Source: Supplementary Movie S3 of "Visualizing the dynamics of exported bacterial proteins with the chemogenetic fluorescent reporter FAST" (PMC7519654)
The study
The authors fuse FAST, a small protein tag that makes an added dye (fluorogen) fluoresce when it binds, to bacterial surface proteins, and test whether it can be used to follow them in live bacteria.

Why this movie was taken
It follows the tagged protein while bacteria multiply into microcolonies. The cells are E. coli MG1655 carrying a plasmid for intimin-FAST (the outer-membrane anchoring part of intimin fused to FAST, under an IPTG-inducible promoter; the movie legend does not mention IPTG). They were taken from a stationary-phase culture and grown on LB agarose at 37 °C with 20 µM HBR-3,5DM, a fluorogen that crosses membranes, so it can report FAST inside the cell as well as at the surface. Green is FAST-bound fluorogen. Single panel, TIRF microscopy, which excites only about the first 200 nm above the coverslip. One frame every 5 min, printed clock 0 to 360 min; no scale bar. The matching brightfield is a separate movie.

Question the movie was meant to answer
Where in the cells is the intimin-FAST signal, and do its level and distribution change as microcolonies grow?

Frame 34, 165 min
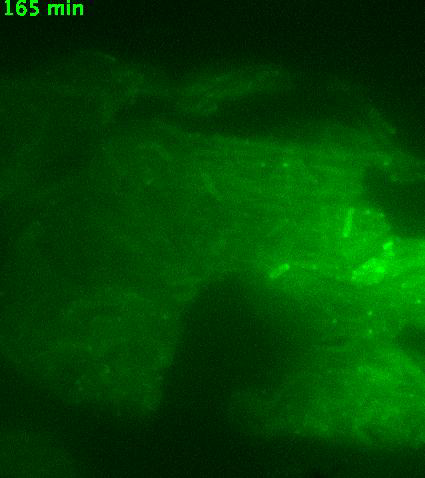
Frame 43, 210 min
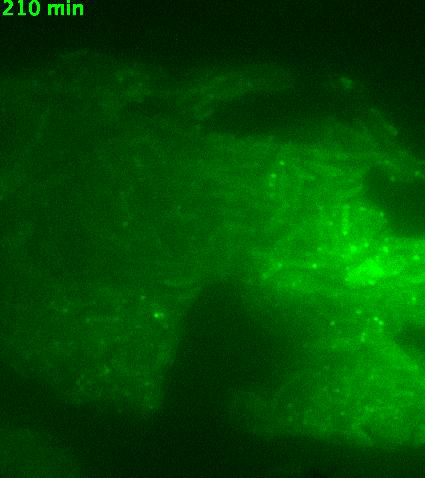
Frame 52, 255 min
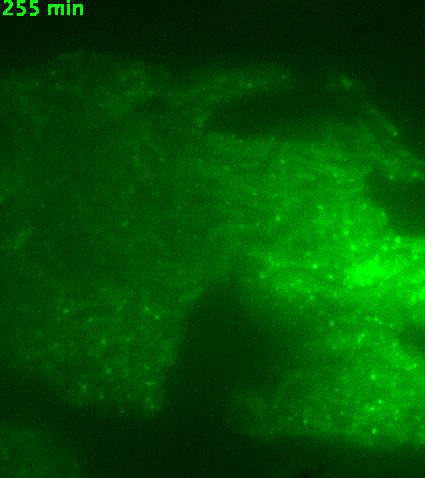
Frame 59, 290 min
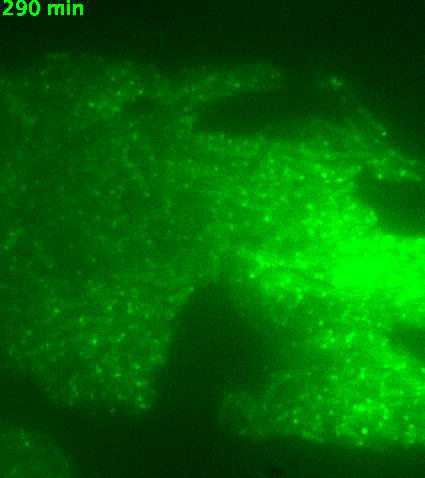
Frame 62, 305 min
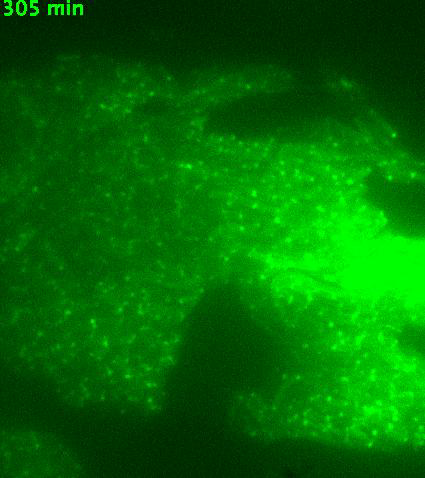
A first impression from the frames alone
Intimin-FAST gathers at cell ends mainly after the layer has stopped spreading. Seen: lasting spots are few at 150-165 min, multiply through 255 min, cover almost the whole sheet by 290-310 min and keep their places to 360 min. The earlier counts against brightfield put about 80% at end-to-end junctions late on, against about 20% by chance. Known: the usual poleward drift of old outer-membrane protein depends on growth inserting new material elsewhere. Inference: spots that appear and strengthen in a resting layer need another source, such as capture at the last division sites, polar aggregates formed by failed export, or membrane material shed between poles.

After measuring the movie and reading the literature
Tagged surface protein gathers at resting cells' ends
In one filmed sheet of E. coli, a tagged outer-membrane protein goes from evenly spread to bright spots at cell ends as growth stops, most spots becoming clear more than an hour after the sheet stopped spreading; the authors already report the switch to the poles at the onset of stationary phase.

Several tests of cause are missing and cannot be run here: an impermeant dye in arrested cells, pulse-labelling, an aggregate marker and a no-FAST stationary control. What follows is one field in one movie.

The observation stands. While the sheet spreads, intimin-FAST is even along the cells: at 105 min end-minus-middle contrast over 442 cells is zero within error. Spreading nearly ends by 150-165 min, the layer shifts once between 180 and 185 min, and slow internal change continues to about 240 min. Spots rise from 60 at 150 min to 131 at 255, 222 at 300 and 356 at 360. At 305 min 81% of 164 scorable spots are at cell ends, against 29% for random points and 46% for random dark-gap points; the share is 64% of 184 by 360 min. The first reader's 80% is a peak value, and the 20% chance level is too low.

The timing is right but softer than stated. Of 177 spots that persist from 315 min, 11% were over threshold at 190 min and the median crossing is 280 min. Yet those sites already had twice the control contrast at 190 min, and weak end contrast is present at 165 min. A display-brightness drop between 305 and 310 min inflates one step of the count. It does not create the trend: end contrast had risen to 0.045 by 305 min, and similar brightness at 105 and 330 min gives 37 and 354 spots.

What the spots are is untested. They brighten while cell bodies do not dim, which suggests build-up rather than emptying of the sides, within display-scaled grey values. Of 128 later spots, 75% sat at a dark gap by 195 min, random 49%, so most needed no fresh division. Growth-driven drift, known for intimin and OmpF in growing cells, may contribute early but fits the later rise poorly. Polar aggregates, known in stationary cells, remain a strong rival because the dye enters cells. Gaps darken after 305 min, an optical warning, though end contrast was clear by 255 min.

No other movie repeats the condition. The growing impermeant-dye colony has 71 weakly lasting detections at 180 min and 20 at the end, a weak negative. End signal rises in 3 of 3 A22-treated cells and not in mecillinam cells.

The paper reports this result and shows this field before and after stationary onset in Fig S6. Only the counts and the lag are added.

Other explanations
Judged probabilities, together with the 40% above making 100%.
1. Polar aggregates of failed export or cytoplasmic fusion, 30%. For: induced display protein, permeant dye, polar foci known in stationary E. coli (PMC8858994). Against, weakly: at 305 min spots register best on dark end gaps, not bright cell bodies (best shift 0,0), but a spot inside a cap may look the same, and at 360 min the best shift is (-1,-1).
2. Growth-driven drift of older outer-membrane protein, 12%. For: known for intimin in growing cells (PMC5814910); weak enrichment at 165-190 min and slow motion to about 240 min leave room for a contribution. Against: signal is even during fast growth; most of the rise comes later.
3. Last division sites, 7%. Of 128 spots crossing threshold at or after 240 min, 75% lay at a dark gap already at 195 min (random 49%) and 87% at 305 min (random 50%). So most did not need a new division, but up to about a quarter could, and a recent earlier division is not excluded. Pole age not traced.
4. Shed membrane or vesicles in gaps, 6%. Spots lie in or next to gaps; untested without a membrane dye.
5. Optical or fluorogen effect (focus, cell shrinkage, dye in gaps), 5%. For: brightfield at spots darkens from 96 to 68 between 295 and 355 min and measured cell length falls from about 14 to 12 px. Against: end contrast is 0.030+/-0.002 at 255 min, before this; no stationary no-FAST control exists.

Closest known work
PMC7519654 (source, opened): same movie and same conclusion; what is left is only the numbers and the lag. PMC5814910 (opened, passages; probably the SpyTag/SpyCatcher study cited): intimin-SpyCatcher002 becomes polar within 45 min, bipolarity lost with cephalexin; differs in growing cells and pulse-labelled surface protein. PMC11912417 (opened, passages): old OmpF polar after about one doubling; growing cells. PMC8858994 (opened, passages): polar cytoplasmic foci in stationary cells, seen in cultures of about 18 h or more; not a membrane reporter. PMC13590524 (opened, passages): growth-independent LPS turnover on entry to stationary phase, no polar enrichment of old LPS. PMC9242858 (abstract only): binary partitioning of outer-membrane proteins.

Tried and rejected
Spot persistence without registration fell to chance at several frames because of fluorescence jumps; phase correlation replaced by explicit search. First segmentation merged neighbours (median solidity about 0.8); replaced by one keeping rod-like objects. S1 as a clean control: dropped to weak negative. Two statements in my first version, that multi-cell gaps are not the main site and that most gaps carry no spot, were not measured and are withdrawn. Searches gave no closer paper in open literature.

